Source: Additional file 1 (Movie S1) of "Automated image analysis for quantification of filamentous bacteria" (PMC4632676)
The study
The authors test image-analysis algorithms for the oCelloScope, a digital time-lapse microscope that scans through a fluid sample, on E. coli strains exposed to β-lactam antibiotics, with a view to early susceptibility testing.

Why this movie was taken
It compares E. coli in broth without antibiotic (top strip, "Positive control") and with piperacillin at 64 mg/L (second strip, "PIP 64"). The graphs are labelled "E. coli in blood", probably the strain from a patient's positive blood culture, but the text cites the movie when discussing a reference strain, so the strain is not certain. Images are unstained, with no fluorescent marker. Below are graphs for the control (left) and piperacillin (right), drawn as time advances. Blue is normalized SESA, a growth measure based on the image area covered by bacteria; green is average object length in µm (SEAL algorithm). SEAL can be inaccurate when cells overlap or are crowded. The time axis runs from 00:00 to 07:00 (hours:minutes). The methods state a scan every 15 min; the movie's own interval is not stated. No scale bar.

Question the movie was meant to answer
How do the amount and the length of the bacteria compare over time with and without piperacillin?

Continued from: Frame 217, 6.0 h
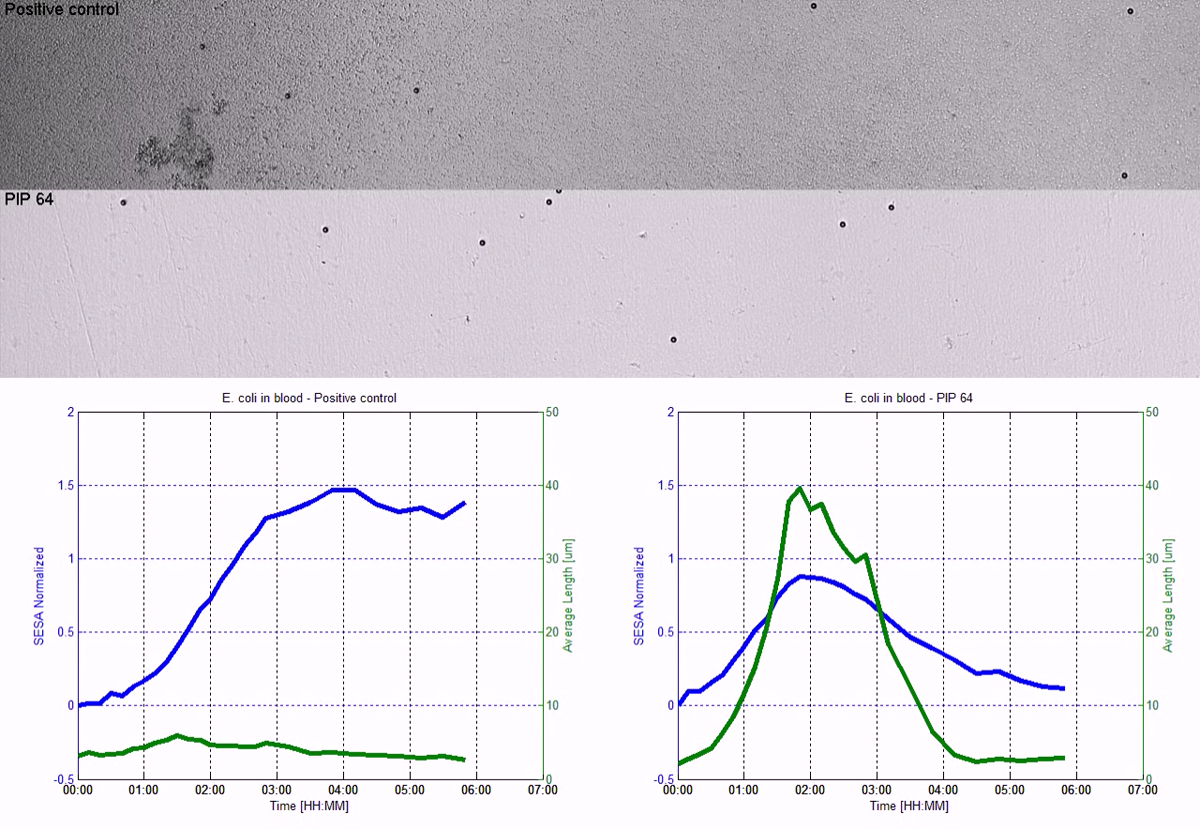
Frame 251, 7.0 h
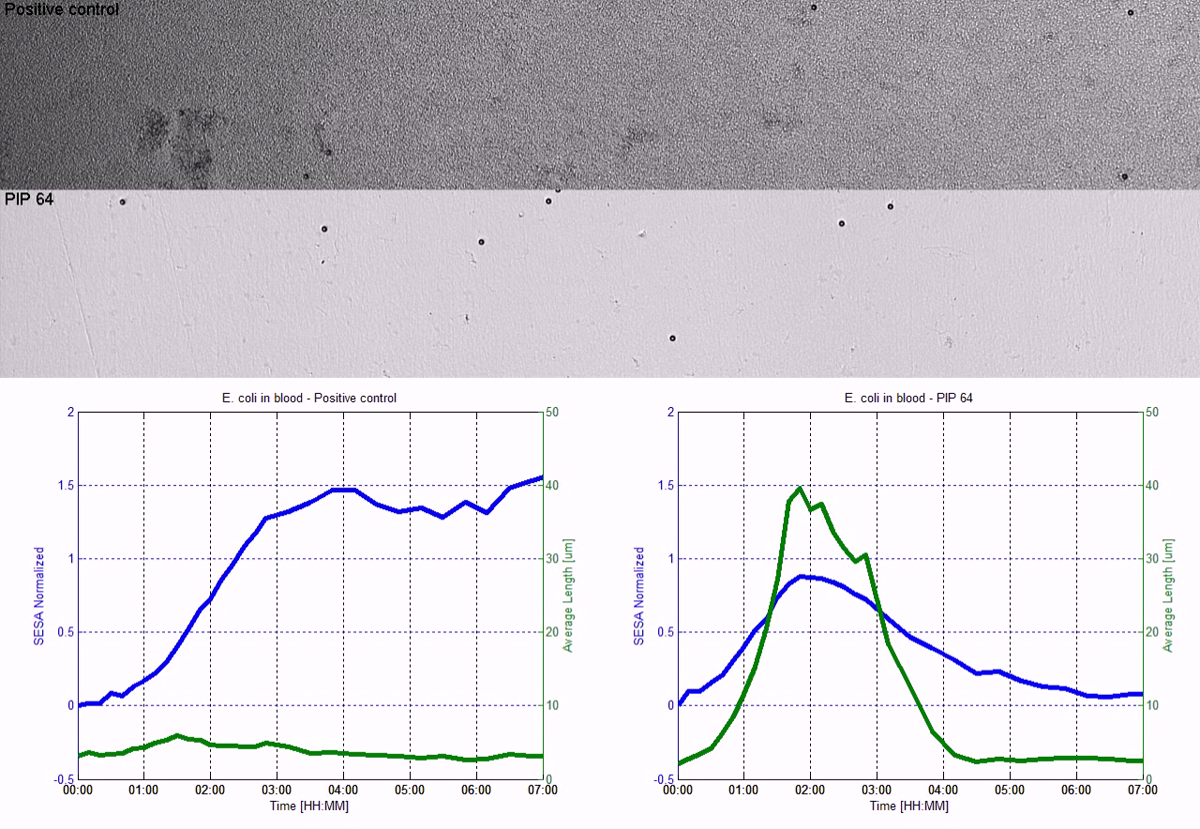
The treated population has reached its end state: no regrowth is visible. SESA falls to about 0.06, then ends near 0.08, a rise too small to call growth, while length stays at 2.5–2.9 µm. The remaining specks and faint threads barely change and neither elongate nor multiply, so they are probably debris and empty envelopes. A few viable survivors can't be excluded without culture.

Control SESA dips to 1.32, then climbs to about 1.56, above its earlier plateau, as the whole field darkens and dense texture refills the sparse zone. Cells are probably still adding biomass slowly, so my stationary-phase reading may have been early, though cells returning to the imaged layer could account for part of the rise. Length returns to about 3.2 µm, weakening the stationary-phase-shortening idea. Small aggregates appear and shift between scans while the large clump fades and breaks up, so cell clusters are probably drifting or re-forming.

Overall, untreated cells turned growth into more short cells; piperacillin-treated cells turned it into filaments that then were lost, probably by lysis.

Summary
*E. coli* grows by inserting peptidoglycan along its side wall and divides by building a septum, and piperacillin appears to have uncoupled the two. Times are from the graph axis. Treated cells lengthened from 2–3 µm to about 20 µm by 1 h 20 min and peaked near 40 µm at about 1 h 50 min, forming long, curved filaments. This fits PBP3 inhibition, piperacillin's main target in other work (PMC6591824), with elongation still running. Individual filaments then stopped lengthening, and from about 2 h they paled one by one into faint threads, most likely by lysis, although no rupture was resolved. Treated SESA peaked with length near 0.88, then fell to 0.22 by 4 h 30 min and below 0.1 by the end. Average length fell to 2–3 µm as fragments and background probably came to dominate.

Control cells left lag by about 1 h, filled the fluid with short rods and formed clusters. Their SESA reached about 1.47 near 4 h, wavered, then ended near 1.56. Their length never exceeded about 6 µm.

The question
Untreated bacteria increased in amount while staying short. Treated bacteria first increased in amount by becoming filaments, then declined almost to baseline. Until about 2 h 10 min, SESA was higher with the drug, so area alone would have suggested growth despite treatment, whereas length separated the populations before 1 h. The movie answers this clearly for the overall pattern: the 1.8 h frame shows filamentation, 3.7 h shows SESA diverging, and 5.1 and 7.0 h show loss against a dense control. It answers only partly for exact values, because crossing filaments, late debris and crowded controls distort length, and late control SESA dips when cells leave part of the imaged layer. It does not prove killing.

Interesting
1. At 64 mg/L, cells elongate for about 1 h 40 min, stall, and only then are lost, at staggered times. Enzymes that maintain the side wall may stay active at first and fail later, with cells differing in when their walls give way. I am fairly sure of the order, but not of the cause. A dose series with fluorescent penicillin competition for each PBP, plus single-cell imaging with propidium iodide, would test it.

2. Control length rises from about 3.5 to 6 µm near 1 h 30 min, then falls. Cells leaving lag may enlarge before division catches up, as known in rich medium. My confidence is moderate, because touching siblings could mimic this. Membrane-stained single cells in a microfluidic device would separate the two.

3. Control cells form clusters that grow, shift and partly disperse, and in the treated well several filaments grow out of granular patches present from the start. This could be autoaggregation, through antigen 43 or curli, or trapping in sample material. My confidence in the mechanism is low. Adhesin mutants, DNA staining and washed inocula would distinguish these.

